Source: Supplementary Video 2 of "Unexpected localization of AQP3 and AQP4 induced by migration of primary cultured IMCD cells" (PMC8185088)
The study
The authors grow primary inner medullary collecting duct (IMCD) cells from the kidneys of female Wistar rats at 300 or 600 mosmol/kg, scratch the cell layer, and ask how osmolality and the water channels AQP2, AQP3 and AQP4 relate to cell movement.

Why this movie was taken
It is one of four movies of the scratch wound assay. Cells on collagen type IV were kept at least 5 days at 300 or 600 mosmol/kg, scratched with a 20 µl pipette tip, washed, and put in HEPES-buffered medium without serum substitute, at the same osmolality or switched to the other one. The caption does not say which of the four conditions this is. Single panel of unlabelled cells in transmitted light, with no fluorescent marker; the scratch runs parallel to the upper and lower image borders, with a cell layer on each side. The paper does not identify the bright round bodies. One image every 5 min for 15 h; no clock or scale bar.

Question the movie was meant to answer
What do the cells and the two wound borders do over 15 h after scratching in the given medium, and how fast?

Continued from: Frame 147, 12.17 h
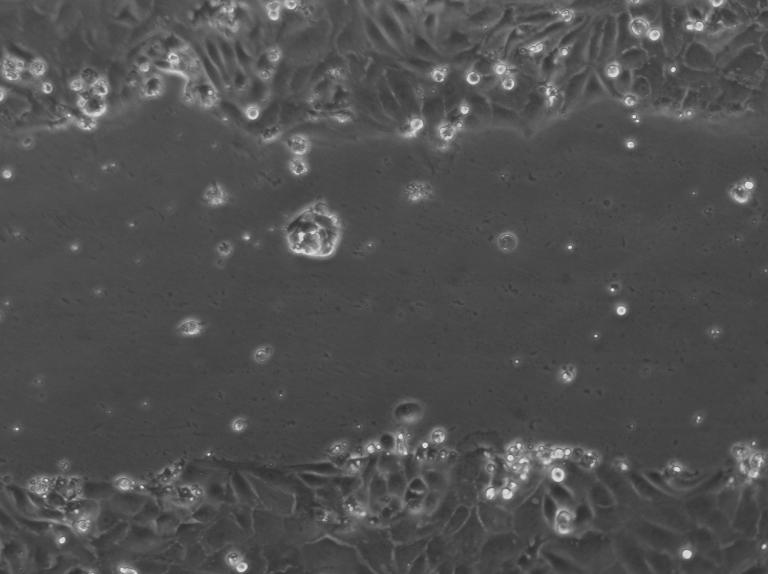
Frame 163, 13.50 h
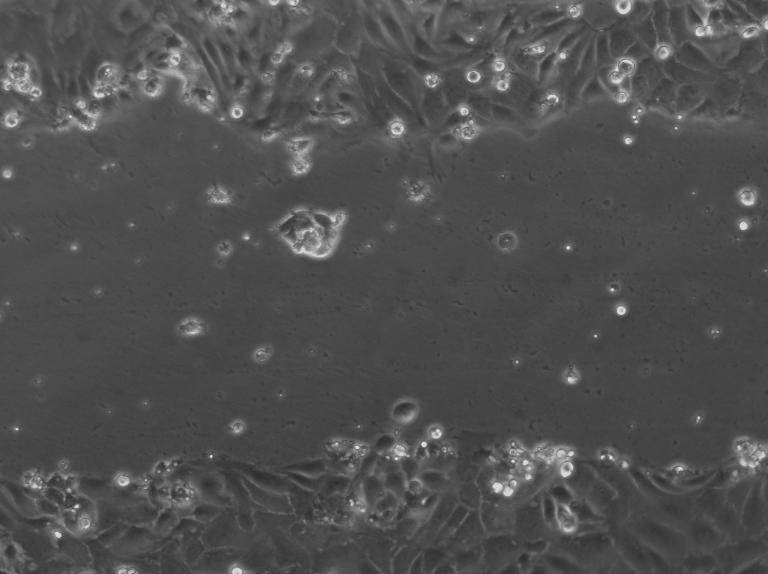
The beaded cluster is drawing out into corners: already angular, it puts out a pointed tip toward the upper layer by 13.08–13.25 h, on the side where the small loose cell joined, and a second corner opposite by 13.50 h. Actin-driven protrusion and integrin grip probably now pull against the cells' mutual adhesion. Its area stays about the same as it lengthens, so this is mainly a change of shape.

The upper border probes further without advancing as a sheet. Thin processes reach from its middle toward the granular loose cell, the small cell's former neighbour, from 12.58 h and extend furthest around 12.83–13.08 h. The former upper pair meets again: the cell that flattened on the border and the partner left behind form a joined, wedge-like pair at the edge by 12.58 h. Beside the notch, the clump leaves the edge and moves back over the layer by 12.42–12.58 h, so its gathering there was temporary.

The lower border barely moves. Beyond it, the smooth, dark oval gains a refractile rim by 13.50 h, suggesting rounding or swelling; its viability remains unclear.

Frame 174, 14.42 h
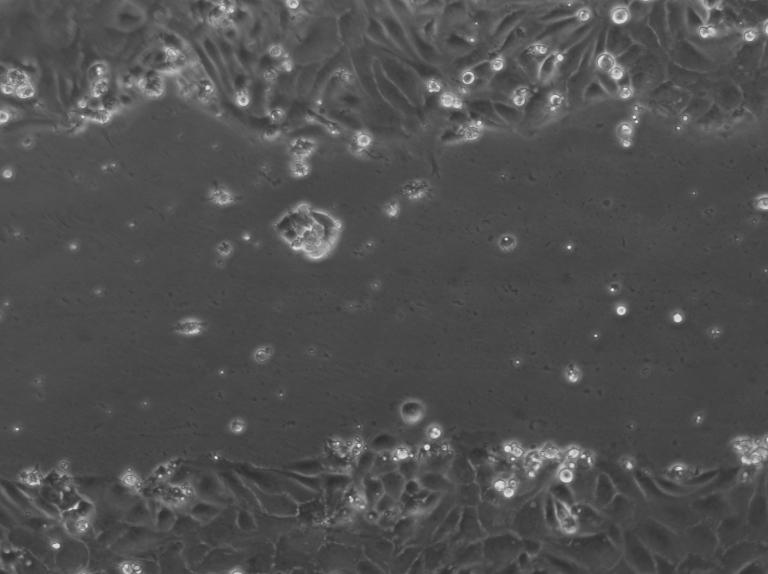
The beaded cluster sheds a small cell, while the two epithelial sheets stay nearly still and most of the wound remains open. The pointed tip bulges out by 13.83 h, has separated as a round cell by 13.92 h, and reaches the granular loose cell near the upper layer by 14.42 h. It leaves from the side where a small cell joined at about 11.6 h and returns toward that cell's former neighbour, so it is probably the same cell, held for over 2 h and then pulled free by its own traction. The tip was thus more likely a departing cell than part of the cluster. The remaining core shortens but keeps its opposite corner and its broad footprint.

The upper border holds a slender process toward the granular cell throughout, yet the sheet does not follow, so the protrusion generates little collective traction. A round cell beside it stays until 14.25 h, then shifts quickly along the edge.

The dark oval becomes round by 13.83 h, supporting rounding, though swelling or death remain possible. A bright body crosses toward mid-wound while neighbours stay put; its unchanged round shape fits rolling, but crawling is possible.

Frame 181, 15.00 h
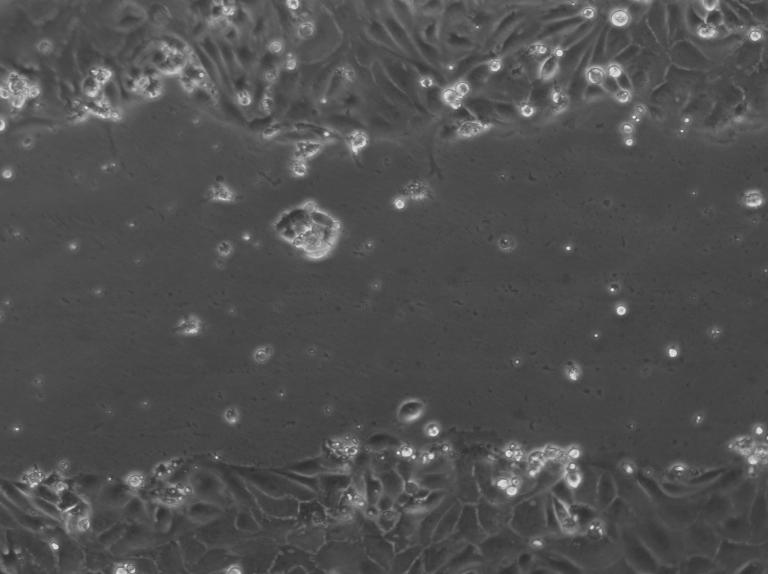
The epithelium ends the 15 h still probing rather than closing, and most of the wound remains open. A second slender process grows into the gap from the upper border, beside the notch: it is faint at 14.67 h, distinct by 14.83 h and still there at 15.00 h. The earlier process toward the granular cell also persists. Actin-driven extension probably forms both, yet neither sheet visibly follows, so protrusion alone is not producing collective traction. Behind the new process, a stretched clump gathers at the edge by 14.83 h.

The small cell shed by the cluster rounds up and stays against the granular cell. The cluster itself holds together over about twice the area it covered at the start, with its dark compartments intact, so spreading or swelling has been lasting. An isolated cell keeps its elongated shape until about 14.92 h, then shortens, probably by contraction. The dark body near the lower layer alternates between oval and round, so my rounding reading was only a passing phase; active contraction or passive tilting could explain this. Slow closure alone cannot reveal the osmotic condition or any aquaporin's role.

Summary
Inner medullary collecting duct cells facing a scratch must grip collagen IV, extend actin-driven protrusions and stay joined to their followers. Here both sheets advance cohesively from the first hour, but the wound stays mostly open. The lower border moves early along its middle and one side (by 2.42 h), then gains again at its middle between 4.17 and 5.33 h behind broad, thin lamellipodia. The upper border fills its notches within the first hour and then creeps until about 8.5 h, as its cells flatten and many elongate toward the gap. Both then nearly stop, and slender processes from 8.3 to 15.0 h extend without bringing the sheet along. Lamellipodial traction probably drives the advance, with spreading of crowded cells contributing, especially at first.

Loose cells left in the wound attach, stretch, retract and swap partners from 0.25 h onward, so many are alive. One reaches the upper border by 10.42 h and another the lower by 12.17 h. A small one leaves a neighbour, probably joins the beaded cluster at 11.6 h, and probably leaves it at 13.9 h to return. The cluster holds together while its area doubles, steadily from about 4.2 h, with dark compartments from 8.0–8.5 h.

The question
The movie answers this partly. Both borders advance unevenly as connected sheets, each by roughly one to two cell widths, without closing the wound. The gap narrows by about 10–12% by 3.25 h, 19–20% by 7.50 h and 17–22% by 15.00 h, depending on how the edge is drawn. Closure therefore falls from 3–4% of the initial gap per hour to about 2%, and to 0.5% or less after 7.50 h. Fixed debris and substrate marks serve as reference. Without a scale bar, speed in micrometres is unavailable. Among the study's three companion movies, one wound hardly narrows, one narrows by about 30% and one by about half, so this one is slow but not the slowest. With no movie's condition stated and one field each, effects of osmolality or aquaporins cannot be judged.

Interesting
The beaded cluster doubles its area and gains lasting smooth, dark compartments. Collecting duct cells might be repolarising and moving fluid into a lumen; flattening or swelling could also explain it, and one recruited cell is too small to do so. Confidence is high for the change, low for a lumen. Confocal imaging of ZO-1, AQP2 and a volume dye, with osmotic shifts, would test this.

The fronts slow while protrusions persist, so protrusion may be poorly coupled to traction, or early spreading may have run its course. Confidence is moderate for slowing, low for cause. Traction force microscopy, cell-area tracking and added serum substitute would help separate these.

Round bodies move faster than the epithelium beneath, and one crosses the whole wound at bursts of two cell widths per 5 min. They could be loosely held epithelial cells, leukocytes or passive bodies. Confidence is high that many move independently, low for identity. E-cadherin, CD45 and viability labels, with flow-tracking beads, would distinguish them.

